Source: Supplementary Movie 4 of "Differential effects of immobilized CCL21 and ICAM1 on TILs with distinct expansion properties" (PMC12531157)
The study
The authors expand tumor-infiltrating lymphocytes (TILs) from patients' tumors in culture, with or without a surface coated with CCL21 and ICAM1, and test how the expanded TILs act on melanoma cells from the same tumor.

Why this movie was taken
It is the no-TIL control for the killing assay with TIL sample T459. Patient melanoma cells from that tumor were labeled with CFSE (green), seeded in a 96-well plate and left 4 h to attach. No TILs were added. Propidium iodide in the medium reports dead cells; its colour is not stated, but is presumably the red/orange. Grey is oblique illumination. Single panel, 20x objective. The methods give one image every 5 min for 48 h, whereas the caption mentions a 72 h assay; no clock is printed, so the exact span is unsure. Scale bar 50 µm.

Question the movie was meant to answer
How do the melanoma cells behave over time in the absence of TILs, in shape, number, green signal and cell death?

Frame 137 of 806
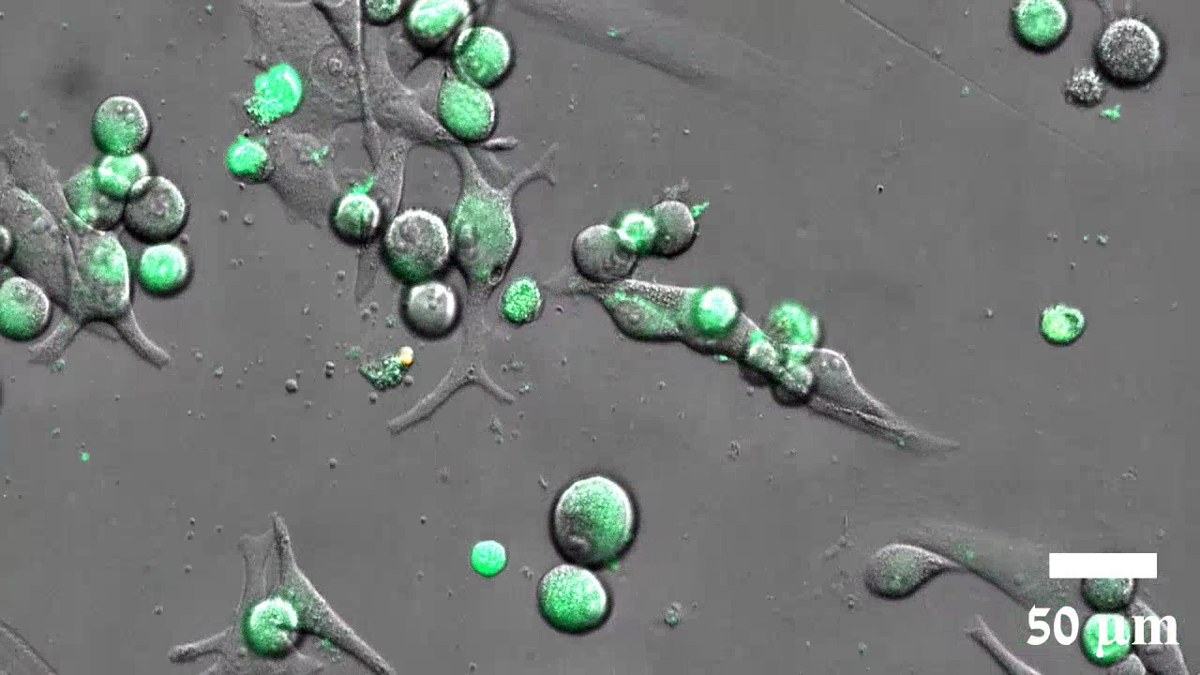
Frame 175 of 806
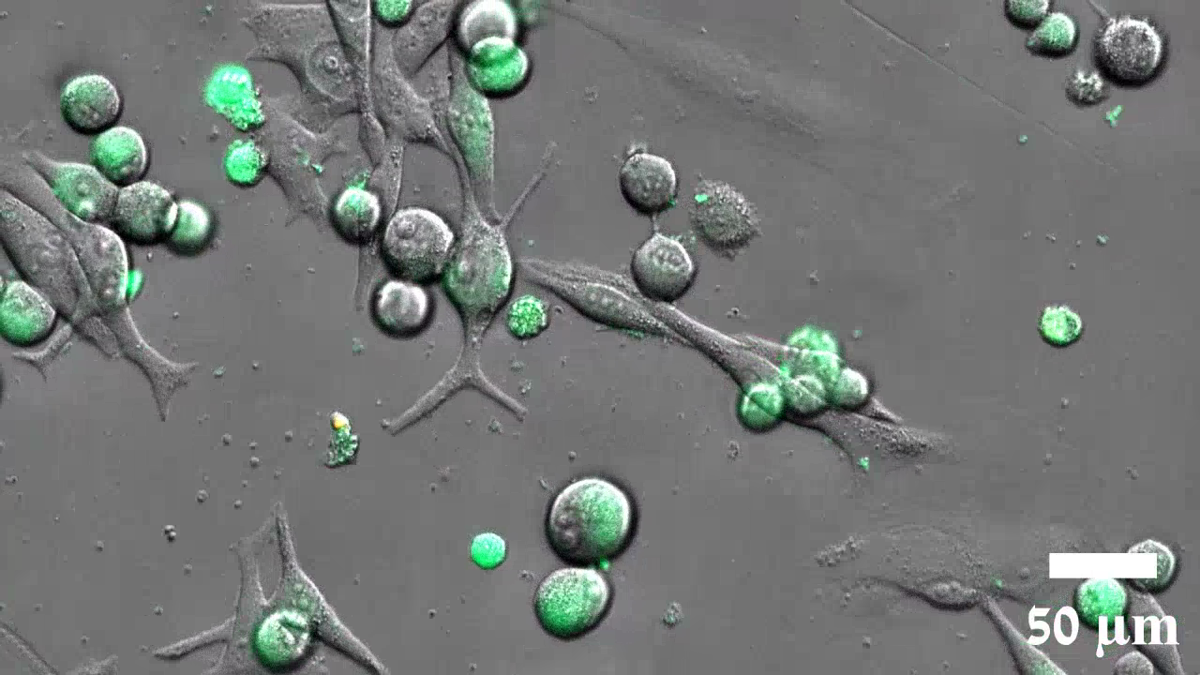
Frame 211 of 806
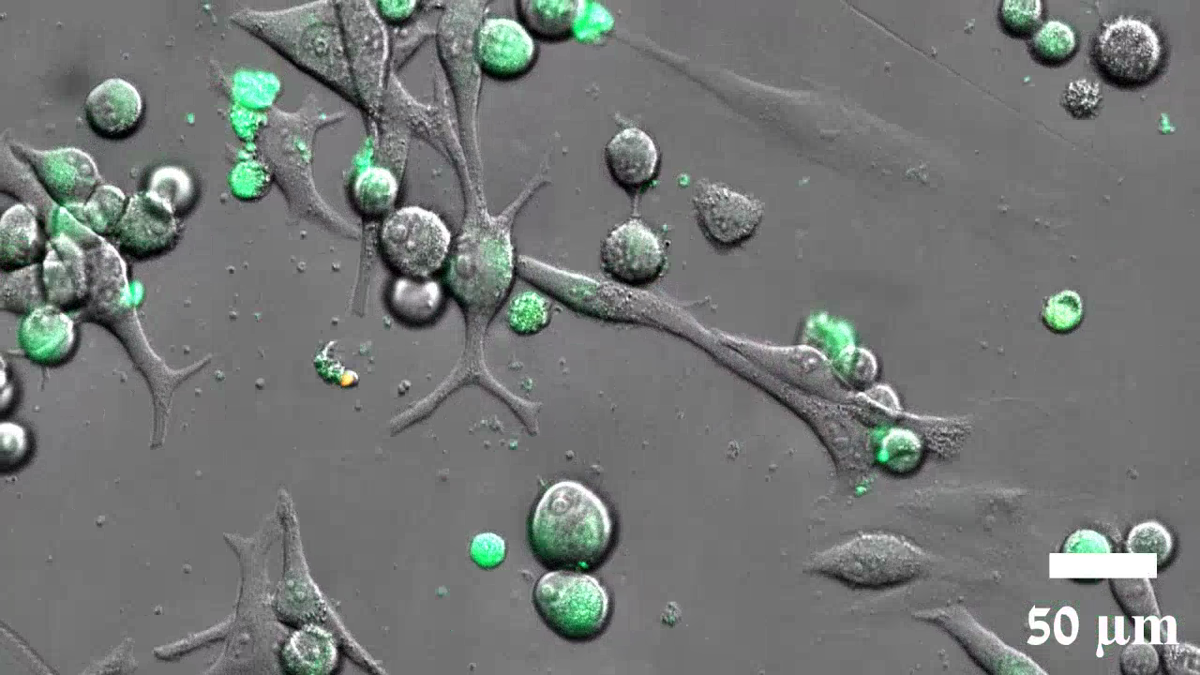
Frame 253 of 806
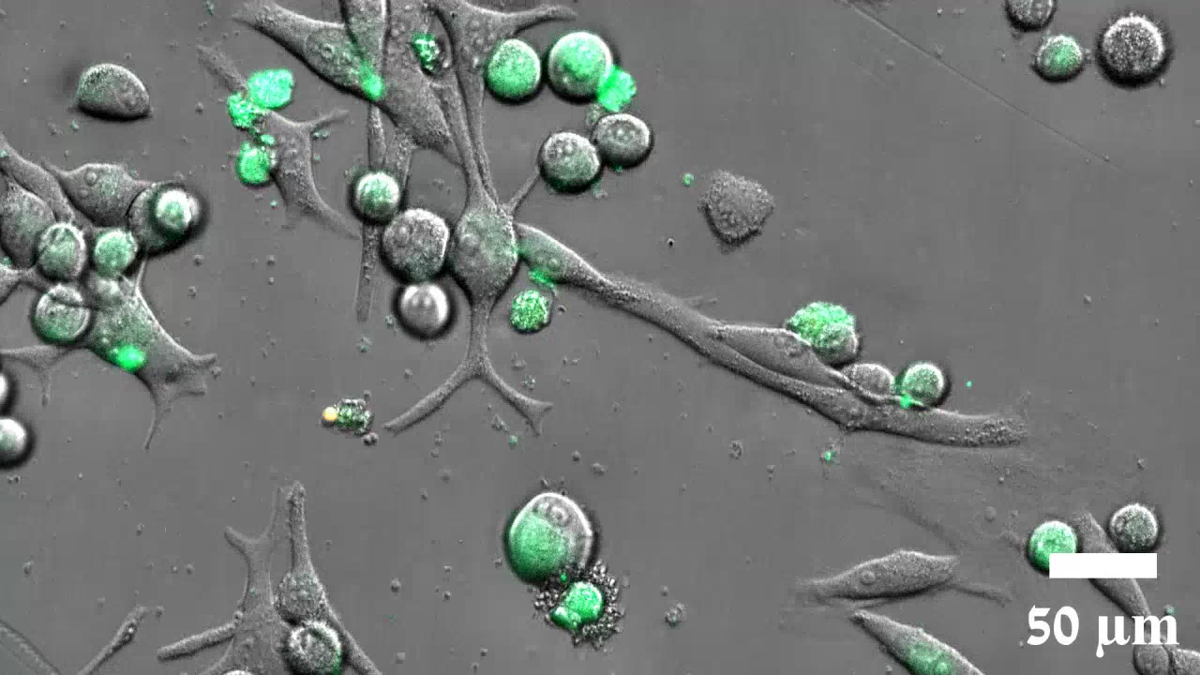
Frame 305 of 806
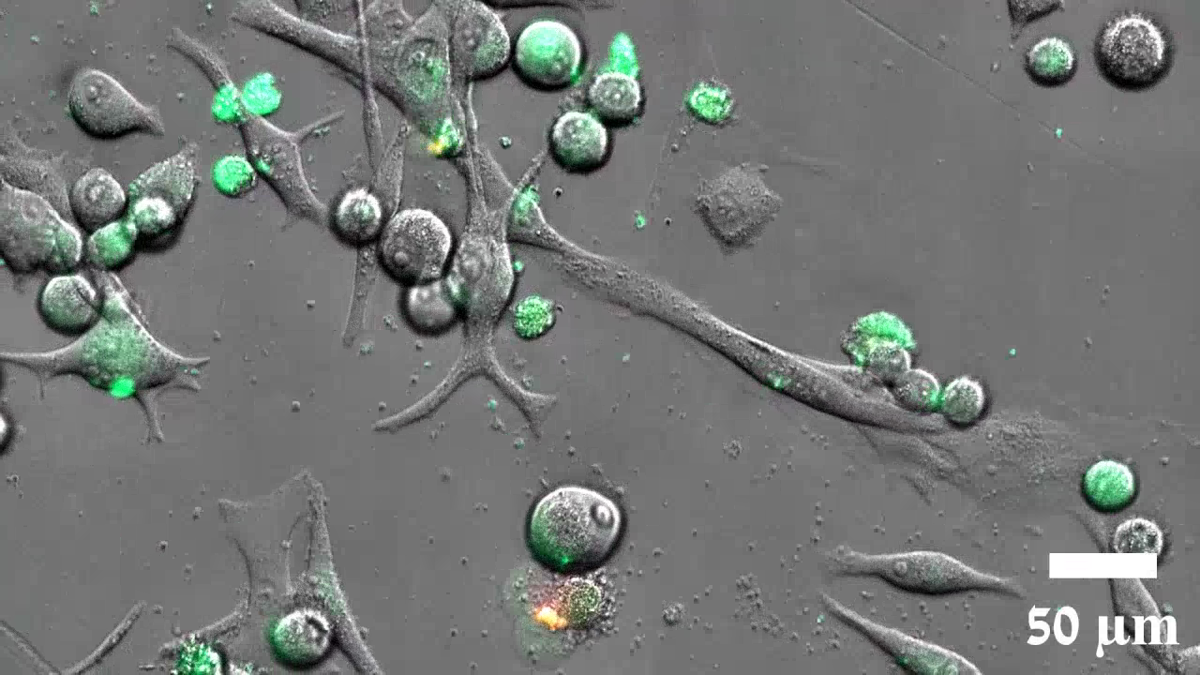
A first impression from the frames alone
A mother's adhesion state before mitosis may predict how soon her daughters spread. Seen: daughters of spread mothers that rounded just before dividing (both near frame 399) begin to flatten within about 1.5 h, and all the lower-left offspring flatten within a few hours. Daughters of already-round mothers are slow. After the division near frame 111, one daughter flattens only around frame 345-355 and the other stays round. At the upper right edge (division near frame 167), a probable daughter flattens only around frames 460-552. The pair born near frame 609 takes from about 679 to 736. Established: mitotic cells that were spread keep retraction fibres and residual adhesions that guide respreading. Inference: round-dividing cells lack this template, or inherit low integrin or low contractility, so adhesion state persists across generations. The sample is small, and daughters of round mothers often sit on other cells rather than plastic.

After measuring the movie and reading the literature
Daughters of round melanoma cells flatten late
In one control movie, 5 of 7 daughters of three melanoma cells that were flat before dividing flattened again within about two and a half hours, against 0 of 4 daughters of two already-round cells, but one daughter of a flat cell was as slow as the quickest of those four, so the link is only a lead.

The deciding tests, many divisions scored blind with matched substrate and culture time, plus an adhesion marker, cannot be run on this material. What follows is five scorable divisions in one field, scored by eye.

Melanoma cells without T cells settle, flatten and divide here. The first reader proposed that a mother's attachment before mitosis forecasts how soon her daughters flatten. Among three flat mothers, 5 of 7 daughters flattened within about 2.5 hours, and 6 of 7 within about 4. Among two already-round mothers, 0 of 4 did so within 7 hours.

The flat cases are clear. The upper-right cell rounds by frame 383, splits at 397-399 and both daughters are flat by 429. The lower-left cell splits abnormally into at least three lobes at the same time, two flattening by 429 and the small third later. A round cell with an interphase nucleus at 85-93 splits at 109-111; one daughter flattens at 347-351, about 20 hours later, and the other appears round to the end, an identity partly inferred. A round cell at the upper edge splits at 165-167; one daughter flattens about 24 hours later, the half-hidden sister after roughly 7-14 hours.

Three things count against the rule. The pair dated 609 came from a ball that entered the field at 525-529, so its earlier state is unknown and I exclude it. A division the reader missed is a counterexample: a flat left-cluster cell splits at 209-211; one daughter flattens within about 2 hours but the sister, on top of neighbours, stays round for about 7.8. A second such event nearby could not be verified. And both round-mother divisions are early, two of three flat ones late. My contrast measure supported isolated cells but disagreed with the eye for some crowded ones.

Round cells are not locked: an undivided one flattens between 461 and 473, and 3 of the 4 late daughters flatten eventually.

The timings are seen; the cause is untested. The likeliest account is that flat mothers leave gripped ground to refill, while daughters of unattached mothers must attach anew, with crowding on top. The nearest paper opened establishes footprint memory along retraction fibres on a scale of minutes; the long delay after division of unspread cells is what remains, in very few cells. The other three movies opened gave no usable division. Source text and legends read do not discuss it; Supplementary Fig. 5 itself could not be displayed. A modest lead, not a predictor.

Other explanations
(a) Position only (on cells versus plastic), about 20%. For: the slow daughter of the spread mother and the never-flattening daughter lie on other cells. Against: the upper-right-edge pair, and the frame-111 pair at 229-331, look to be on plastic yet stayed round. What lies beneath cannot be verified in oblique light.
(b) Time in culture, about 15%. For: both round-mother divisions are early (111, 167) and two of three spread-mother divisions late (about 399). Against: one daughter of the 211 division flattened within 2 h, a single case.
(c) Stable inherited low adhesion, about 10%. For: roundness lasting 20-58 h after division. Against: 3 of 4 daughters flatten in the end, and an undivided round green cell flattens between 461 and 473, so the state is reversible.
(d) Identity errors: unlikely for the main events, possible for the daughter that stays round to 805.

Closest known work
Nearest opened: PMC7614879 (passages). Same: reports and reviews that retraction fibres carry a memory of the mother's shape and daughters respread into her footprint; rate of respreading is altered by Ras. Differs: MCF10A, minutes scale, adherent mothers. What is left as new: hours-to-day timing for daughters of non-spread interphase mothers next to spread ones, in 5 divisions of one patient line.
PMC3923115 (opened, passages): COLO 205 attached and suspended subpopulations re-form a 7:3 ratio within 8 h; same: coexisting reversible states; differs: population level, no lineages in passages read.
Abstract only: PMC10104879 (mitotic integrins reduce matrix and strengthen cell-cell adhesion), PMC4910015 (adhesion geometry to spindle orientation), PMC8124513 (floating viable cells reattach).

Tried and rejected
Counting the 603-605 pair as a round mother: rejected, it entered from outside the frame. Contrast as an objective spreading score: works on isolated cells, fails or disagrees in crowded places (values listed above). Video1 as a replicate: tracks lost. Checks produced no pictures, so a possible further spread-mother division near 205-213 in the left cluster, whose green daughter seems to stay round for hours, could not be verified; if real it would be a second counterexample and would weaken the rule further.

